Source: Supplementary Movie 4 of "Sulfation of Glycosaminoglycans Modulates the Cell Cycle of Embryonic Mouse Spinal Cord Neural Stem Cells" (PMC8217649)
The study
The authors culture neural stem/progenitor cells from the spinal cords of E15.5 wild-type SV129 mice, block sulfation with sodium chlorate, and use time-lapse microscopy and single-cell tracking to study division in EGF or FGF2.

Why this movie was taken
It is the FGF2 plus 30 mM sodium chlorate example; companion movies show the other conditions. Dissociated neurosphere cells grow on poly-D-lysine and laminin. Right: phase contrast, no fluorescent marker; red marks appear to indicate tracked cells. Left: the lineage tree of one starting cell, blank at first, with numbered cells and time running downwards (grid lines every 12 h); "?" means a cell could not be traced further. Images were acquired every 5 min for at least 90 h; the interval between movie frames is not stated. No scale bar is visible.

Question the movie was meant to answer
How do the tracked cell and its descendants divide over time when sulfation is inhibited in FGF2, and how is the timing of sister-cell divisions related?

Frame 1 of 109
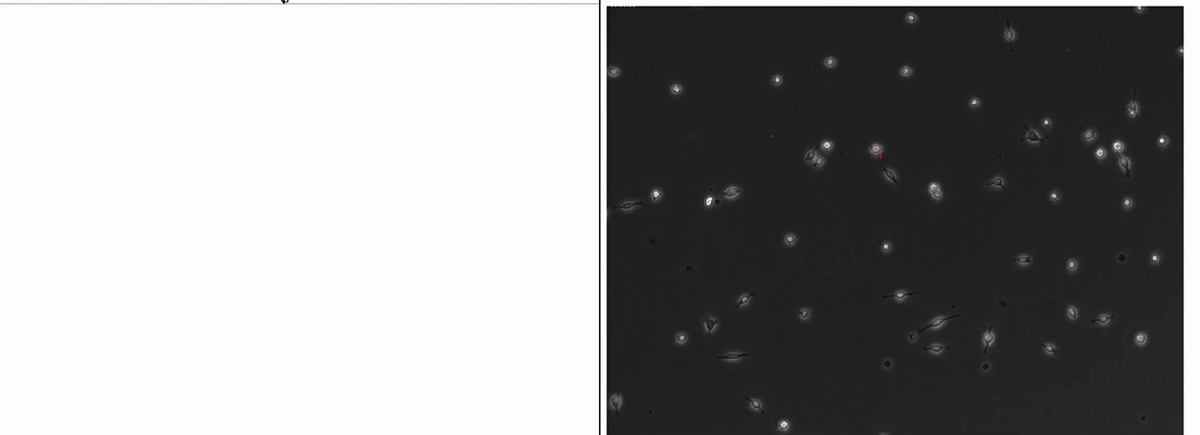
These are neural stem/progenitor cells from embryonic mouse spinal cord, dissociated from neurospheres and kept cycling by FGF2. FGF2 signals best when heparan sulfate bridges it to its receptor, and that bridge depends on sulfate groups along the sugar chain. Chlorate blocks synthesis of PAPS, the sulfate donor, so newly made heparan and chondroitin sulfates are undersulfated. The outcome is not simply loss of FGF2 signalling: in earlier work on spinal cord precursors, the FGF2 medium also contained ready-made heparin, and chlorate raised ERK phosphorylation and held cells in G2 (PMC3423038). The experiment asks whether a founder cell and its descendants still divide, how long each cycle takes, and whether sisters, which inherit similar contents from one mother, stay in step.

The culture is now sparse and still settling. Many cells are rounded and phase-bright, so weakly spread, while others have gripped the laminin, presumably through integrins, and extended two thin, opposed processes. Untreated progenitors in FGF2 also take this bright-bodied, bipolar form (PMC6078350), so it is no sign of chlorate. Rounding alone cannot separate poor attachment from mitosis or early death. One touching pair could be finishing cytokinesis or simply be incompletely dissociated. A few small, dark bodies are probably debris or dead cells. The founder, cell 1, is compact and rounded, with no division recorded in its blank tree.

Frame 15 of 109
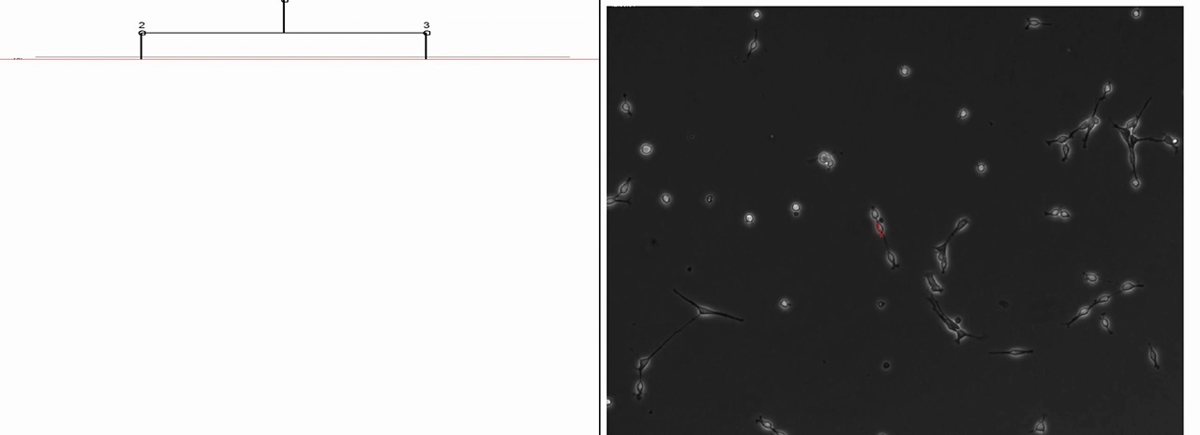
Founder cell 1 has completed a division, so this progenitor can still finish the cycle it was in under chlorate. The tree places this at about 7 h and names the daughters 2 and 3. Mitotic rounding cannot be picked out, because the founder was round and bright from the start and had touched a neighbour by about 4 to 5 h; the little cluster then spread into a star and a short chain of at least three cells. Because the founder's birth was not seen, 7 h is not a cycle length: it may already have been past the G1 restriction point, where FGF2 signalling matters less, and may still have carried older sulfated chains. The daughters, now roughly 5.5 h old, give the first full intervals to time; neither has divided.

Across the culture, more cells have spread into long bipolar or branched forms, and several line up end to end in loose chains. They move substantially between frames, so undersulfation has not abolished adhesion or migration. Chains probably combine contact between migrating cells with sisters staying close. Some cells remain round.

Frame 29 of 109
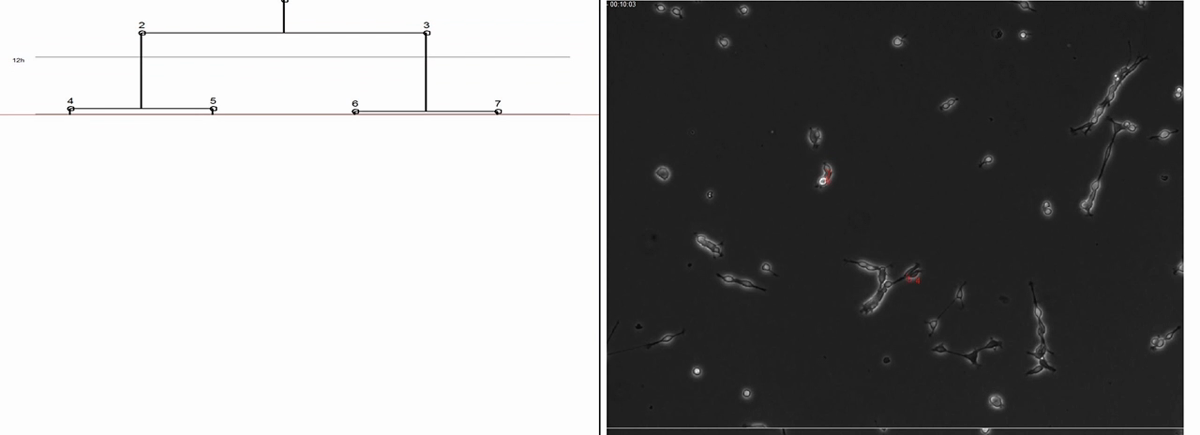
Cells 2 and 3 have each completed a full cycle and divided, so undersulfation has not stopped this family from passing through every phase. The tree and the frame clock (24 h 10 min) put both divisions at about 23 h, giving cycles of roughly 16 h; cell 3 divided perhaps half an hour after cell 2. Cell 2 rounded up and turned phase-bright at the edge of a cell cluster shortly before its daughters 4 and 5 appeared there; 6 and 7 come from cell 3.

The sisters had parted soon after 12 h, cell 2 joining this cluster while cell 3 moved away and joined a smaller group. Their close timing despite different neighbours fits inheritance from the mother, such as cyclin or CDK-inhibitor levels, though shared medium or chance could also explain one pair. Sixteen hours is not slow: untreated spinal cord progenitors in FGF2 took about 23 h in this generation (PMC6078350). Residual sulfation, heparin if it was added with the FGF2, or FGF2 acting without a sugar partner, which it can do at higher dose in other cells (PMC6924264), could sustain the cycle. Neighbouring clusters keep rearranging, so cells remain motile.

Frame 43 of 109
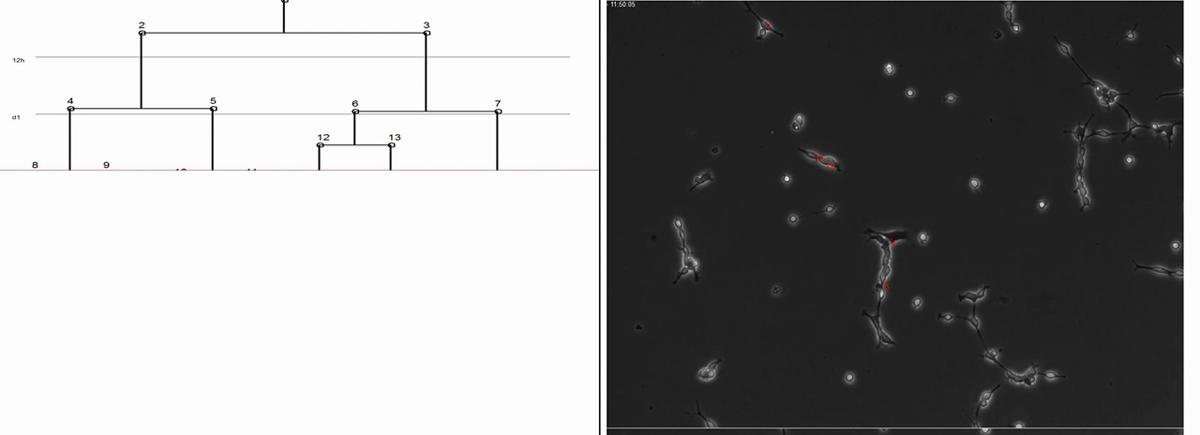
Sisters 6 and 7 have fallen out of step, which weakens my earlier suggestion that shared inheritance keeps pairs synchronised. Cell 6 divided at about 30.5 h by the tree, only about 7 h after birth, while cell 7 is still undivided at over 12 h. Seven hours is very short for a neural progenitor, since S phase, G2 and mitosis usually take most of that, leaving almost no G1. Probably cell 6 inherited enough cyclin D to skip most of G1; a tracking swap or a misjudged birth is also possible.

Neighbours do not obviously explain the difference, because both sisters changed company. Cell 6 lay in a short chain with untracked cells until about 28 h and still had processes half an hour before it divided; it is next seen as a bright, compact body holding both daughters. Cell 7 migrated off alone as a round cell and then joined a chain by about 30 h. Daughters 12 and 13 have stayed together and elongated. In the cluster, cells 4 and 5 have exchanged order along the chain, so undersulfated cells still migrate over one another. Labels 8 to 11 announce their divisions, but neither is visible yet; at nearly 13 h old, both are more typical than cell 6.

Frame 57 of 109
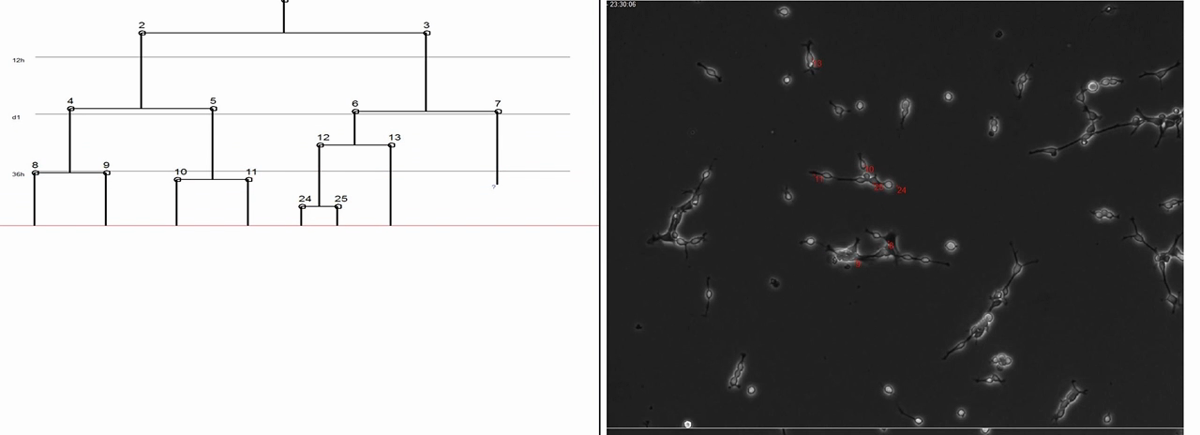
Cell-cycle progression continues in this family, with no sign of slowing as chlorate exposure lengthens. By the tree, cells 4 and 5 divided at about 36.5 and 38 h, after cycles of roughly 13 and 15 h, against 16 h for their mother. Untreated spinal cord progenitors in FGF2 took about 15 h in this generation (PMC6078350), so these cycles look normal so far. Heparan sulfate made before treatment has probably been largely turned over and diluted, so residual sulfation, any heparin in the medium or less heparan-dependent FGF2 signalling may carry cells through.

Cell 5 rounded up within the chain before dividing. Cell 12 also rounded, then divided at about 43 h after nearly 13 h, so cell 6's 7 h cycle was not passed to it; its daughters 24 and 25 soon respread. Sister 13 is undivided at about 17 h. Thus 4 and 5 stayed fairly close, whereas 12 and 13 did not. Cell 7, near the field edge, was lost at about 39 h, probably by leaving, so its cycle is only known to exceed 15 h.

Cells 10 and 11 migrated away from 8 and 9 to join 24 and 25, so proximity does not reliably indicate kinship.

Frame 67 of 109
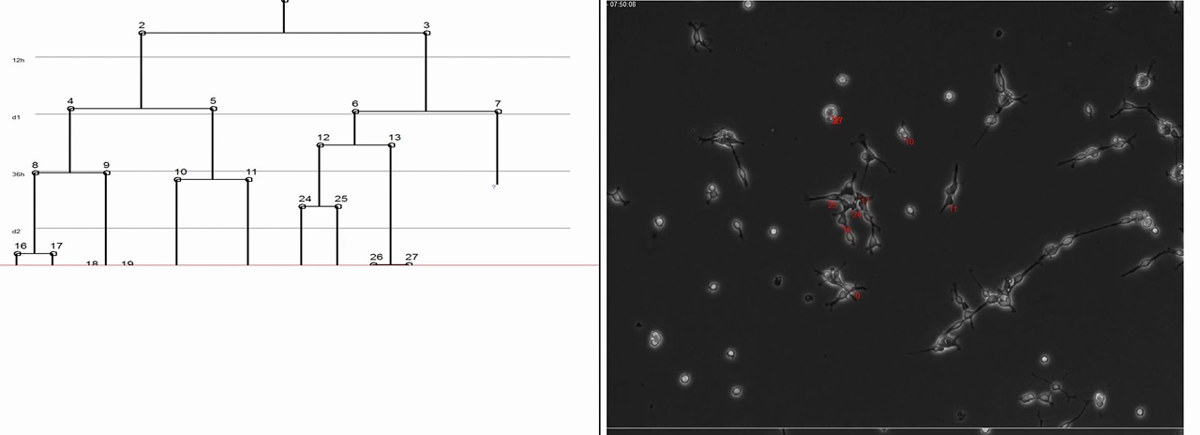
Division continues, but the latest cycles are mostly longer, so my earlier statement that nothing was slowing needs qualifying. By the tree, cell 8 divided at about 53 h after roughly 17 h, against 13 h for its mother. Cell 13 has just divided at about 55.5 h after some 25 h, nearly twice sister 12's cycle. Cells 10 and 11 are undivided at about 18 h, and cell 9 at over 19 h. Untreated progenitors in FGF2 instead shorten their cycles with each generation (PMC6078350), so the lengthening is suggestive. Which phase grows cannot be seen: earlier work found chlorate holding spinal cord precursors in G2, with S-phase entry unchanged (PMC3423038), although a longer G1 or ageing medium remains possible.

Cell 13 kept long processes until shortly before mitosis, then withdrew them and rounded; its daughters still overlap. Cell 8's daughters flattened within about an hour, so undersulfated cells re-adhere quickly. Cell 10 also rounded for some hours around 48–51 h but respread undivided, confirming that rounding alone is not mitosis.

Cells 16 and 17 now share a cluster with 24 and 25, whereas 10 and 11 have migrated away.

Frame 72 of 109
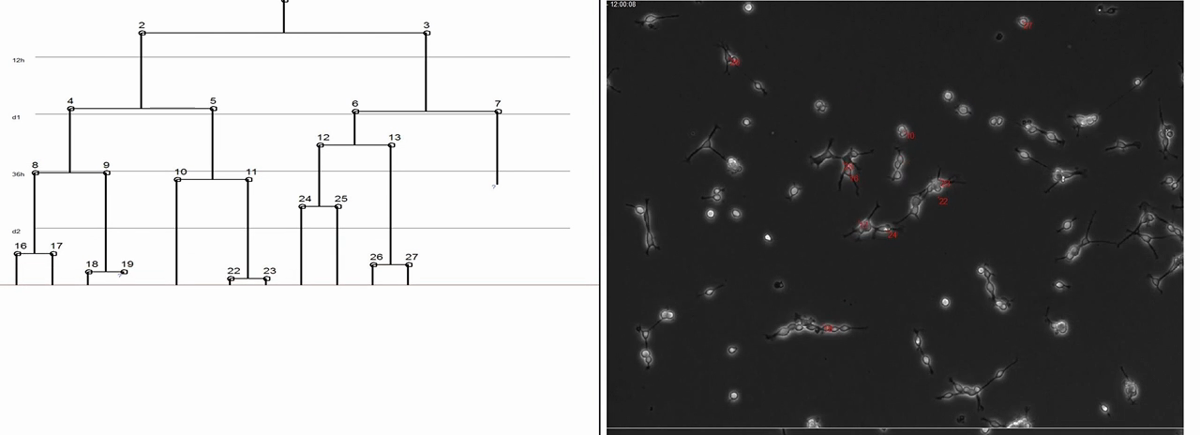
Cells 9 and 11 have divided, so progenitors still cycle after two and a half days in chlorate, but more slowly than their mothers. By the tree, these divisions fell at about 57 and 58.5 h, giving cycles near 21 h against 13 and 15 h in cells 4 and 5. Cell 11 withdrew its bipolar processes, was rounded by 57.5 h and divided about an hour later; its daughters 22 and 23 had respread and joined a chain within about another hour. Such a brief rounded stage and recovery put the extra time in interphase, but phase contrast cannot tell G1 from the G2 delay reported under chlorate (PMC3423038).

Sisters remain loosely coupled: 9 trailed 8 by some 4 h, while 10 is undivided at about 22 h. Cell 10 stays small, bright, two-lobed and almost stationary, perhaps poorly attached, arrested or ailing. Cell 19 was lost soon after birth, probably in its crowded clump, so its fate is unknown.

The mixed cluster has split, leaving 16 with 25 and 17 with 24. Cells 26 and 27 also parted; one rounded, then jumped far, suggesting drift or a tracking error rather than crawling.

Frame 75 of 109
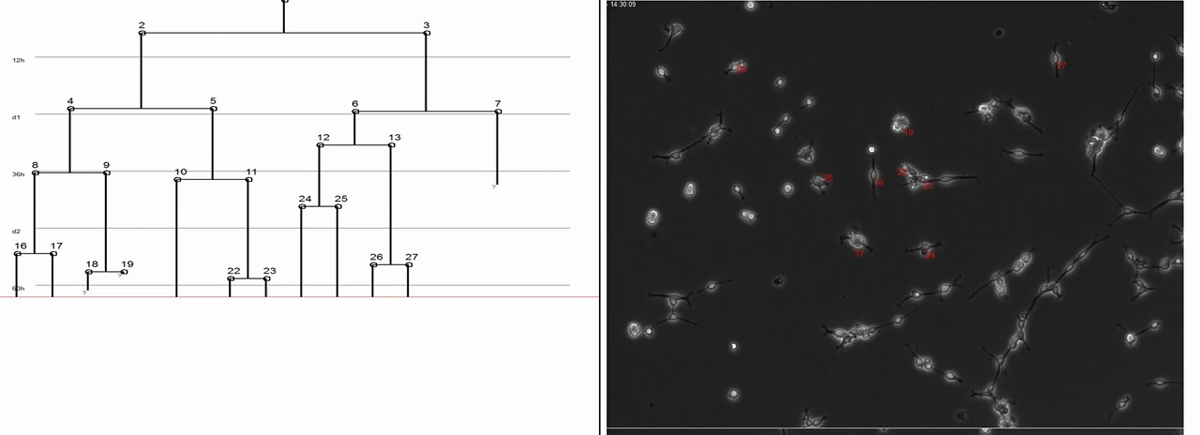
No family member divides over these 2.5 h (about 60 to 62.5 h by the clock), and several cells are already well beyond their mothers' cycles. Cells 24 and 25 are undivided at about 19 h, against the 13 h of their mother, and cell 10 at about 25 h. Most of the others were born within the past 10 h and are probably in G1 or S phase.

Adhesion and motility remain active. The last mixed groups have dispersed: 16 left 25, rounded, then became bipolar, while 17 and 24 moved apart. Sisters 22 and 23 separated within an hour and soon met again. The long-jumping daughter of cell 13 has regrown two processes, so it is alive. Elsewhere, cells have joined into a long chain.

Cell 10 now sits in a larger, many-lobed body, with no division recorded. Probably the pair beside it rounded up and joined it, although blebbing remains possible. Cell 18 was lost at about 61 h in its clump, so neither daughter of cell 9 can be timed.

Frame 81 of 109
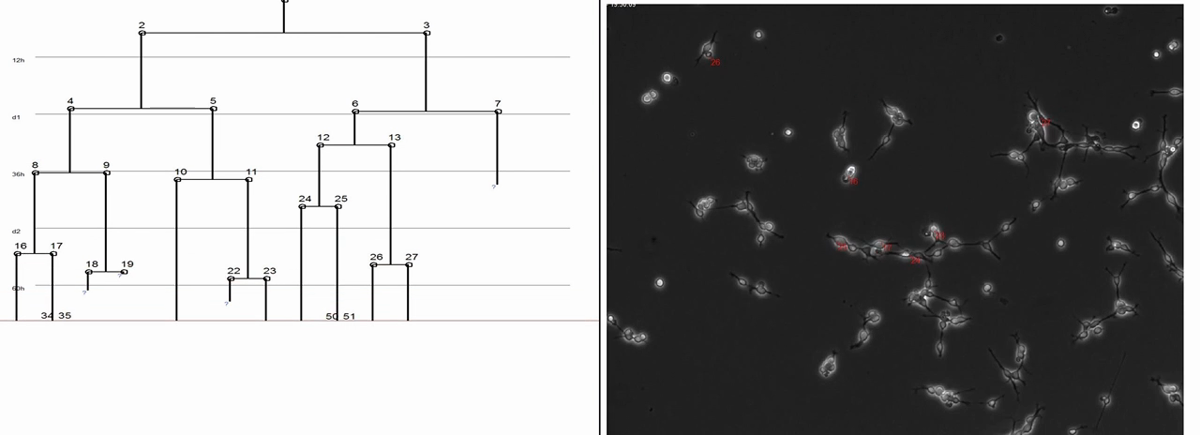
No tracked progenitor divides over these five hours (clock about 62.5 to 67.5 h), and the long cycles persist in three of them. Cells 24 and 25 are now undivided at over 24 h and cell 10 at nearly 30 h, whereas 17 is only about 14 h old. Labels 34/35 and 50/51 announce divisions of 17 and 25, but neither has happened yet. If 25 divides soon, its cycle will be nearly twice its mother's 13 h, through a longer G1 or G2 that these images cannot separate.

Motile cells have reassembled the mixed group I called dispersed: 17 and 24 linked by processes, 23 joined their network, and 25 migrated in last, so contacts are made and broken irrespective of kinship. Cell 10's cluster put out long processes by about 66 h, which weakens my suggestion that it was ailing or poorly attached. Cell 16 rounded, respread, then rounded brightly again, possibly entering mitosis. Cell 22 was lost at about 63.5 h after contacting 23; crowding or death could explain it.

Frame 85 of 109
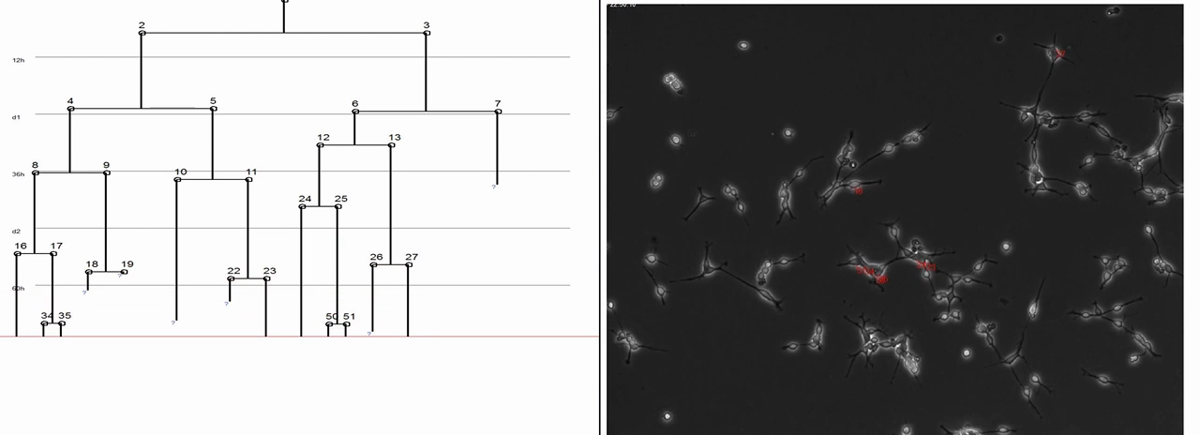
Two progenitors divide within roughly half an hour of each other in the same clump, cells 17 and 25, both at about 68 h by the tree. Cell 17's cycle was about 15 h, shorter than its mother's 17 h, so my claim that slow cycling persists was too general. Cell 25 took about 25 h, nearly twice its mother's time. They come from opposite branches of the family, while their own sisters, 16 and 24, remain undivided at about 17.5 and 27.5 h. Shared contact could have helped trigger both, but chance is as likely, and crowding makes identities uncertain.

The daughters, 34/35 and 50/51, first crowd together, then extend processes within about two hours, while 23 and 24 shift aside, still linked to them. Cell 16 respread undivided, so its bright rounding was not mitosis.

Cell 10 was lost at about 67.5 h, undivided after some 30 h, for no visible reason. Cell 26 was lost at about 70 h after reaching the field edge, probably by migrating out.

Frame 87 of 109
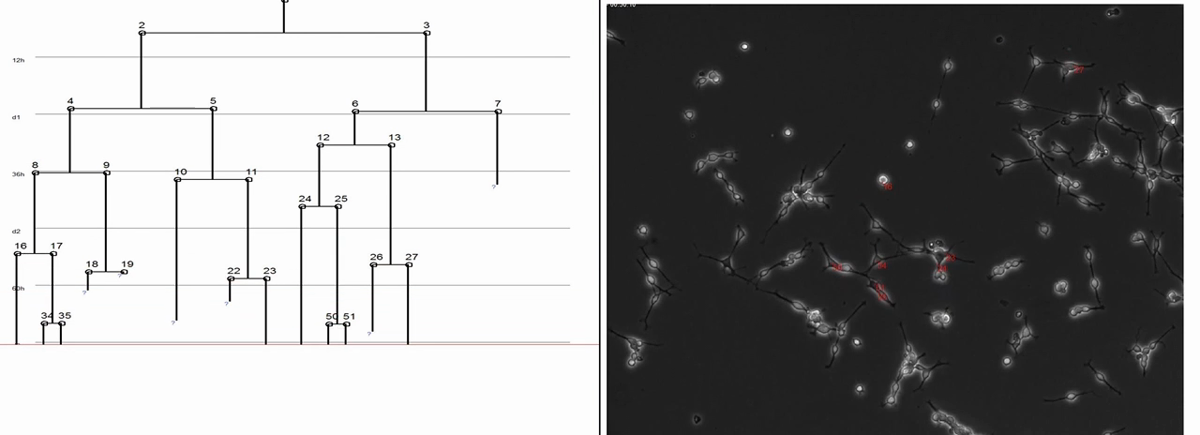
No tracked progenitor divides over these 100 minutes (clock about 70.8 to 72.5 h), but cell 16 may be preparing to. It withdrew its two processes and left its cluster, and it is now an isolated, phase-bright sphere that has stayed round for at least 50 minutes. At about 19.5 h old it could be in mitosis. But 16 has rounded and respread undivided before, so loss of adhesion is just as plausible until two daughters appear. Its sister 17 divided over 4 h ago, so this pair is already well out of step.

The daughters of 17 and 25, about 4.5 h old and probably in G1, are spreading and regrouping. Cell 34 has put out several processes, 50 has elongated apart, and 51 now lies against its distant cousin 35 rather than its sister, unless labels were exchanged in the crowd.

Cell 24 remains undivided at about 29.5 h, beside a lobed body of uncertain identity. Cell 27, at about 17 h, stays spread with two processes, so undersulfation still permits adhesion.

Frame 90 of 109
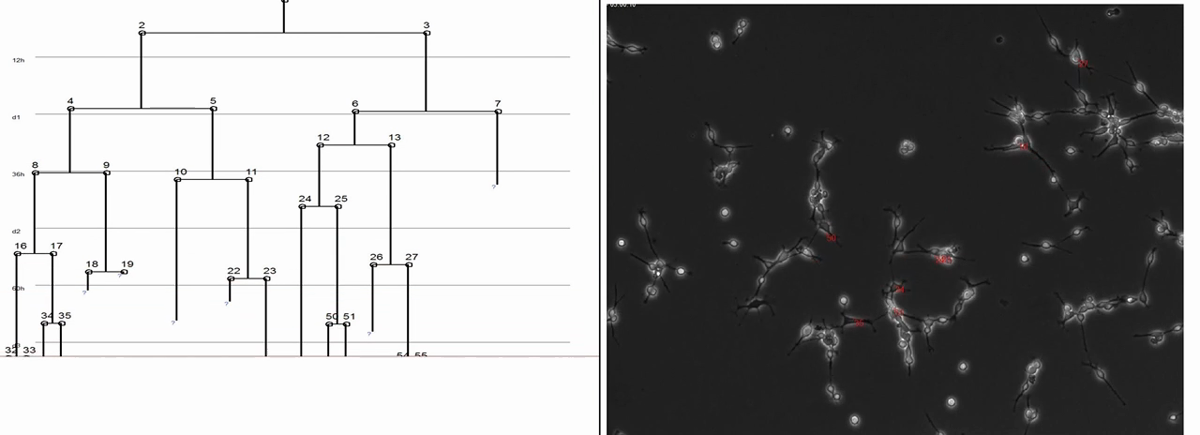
No tracked progenitor divides over these 2.5 h (to about 75 h by the clock), and no daughters came from cell 16's lone rounding. Its label travelled some ten cell diameters within 50 minutes to a bright body in another network, then lay on a spread, single cell. That speed suggests the cell detached, drifted and re-adhered rather than crawled, but an untracked lobed body appeared near its old place in the same step, so a tracking swap is a real possibility. By the end a bright, compact body again lies at its label, and labels 32/33 and 54/55 announce divisions of 16 and 27, now about 22 and 19.5 h old. Repeated rounding could reflect unstable adhesion, perhaps from undersulfated proteoglycans, but untreated cells would be needed to show this.

Cell 24 remains undivided at about 32 h, longer than any cycle completed here, so it may be held in G1 or G2, or have left the cycle.

The youngest cells, about 7 h old, regroup quickly. Cells 35 and 51 separate, 50 migrates to another chain, and 51 joins a thickening clump that also takes in 34, so neighbours again cross family branches.

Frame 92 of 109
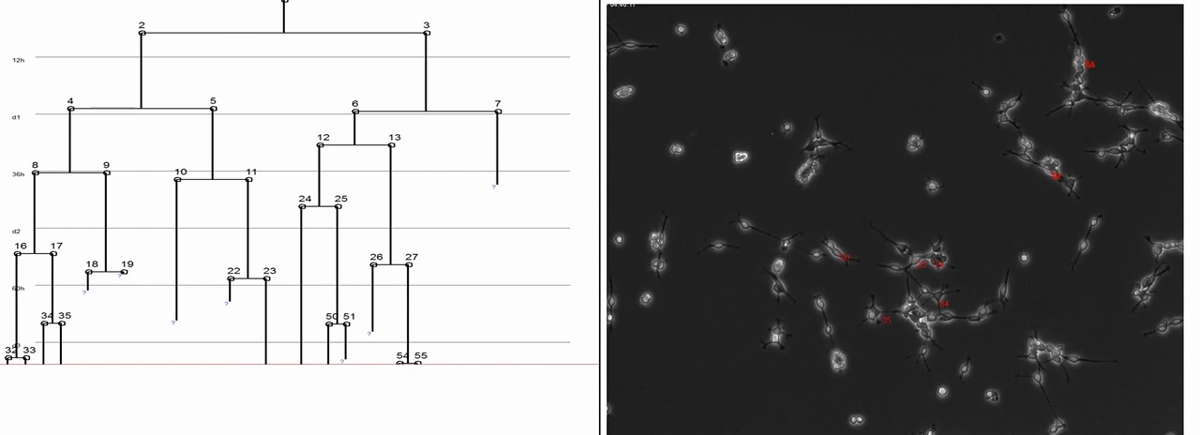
Cells 16 and 27 have both completed division, so progenitors with undersulfated glycosaminoglycans still pass through the whole cycle after three days. By the tree, 16 divided at about 75.3 h and 27 at about 76.4 h, after roughly 22 and 21 h. Cell 16 took some 7 h longer than its sister 17, so inherited state did not fix their timing; 27 was somewhat faster than its mother's 25 h. The bright body at 16's label had become a two-lobed body beside labels 32/33 within 50 minutes, so this last rounding was probably mitotic. Daughters 32 and 33 remain together within a linked chain, as do 54 and 55 in theirs.

Cell 51 was lost at about 75.5 h, some 7.5 h old, probably through crowding in its clump, though death is possible. Cell 34 migrated out of the clump's edge, extending processes. Cell 24 is still undivided at over 33 h.

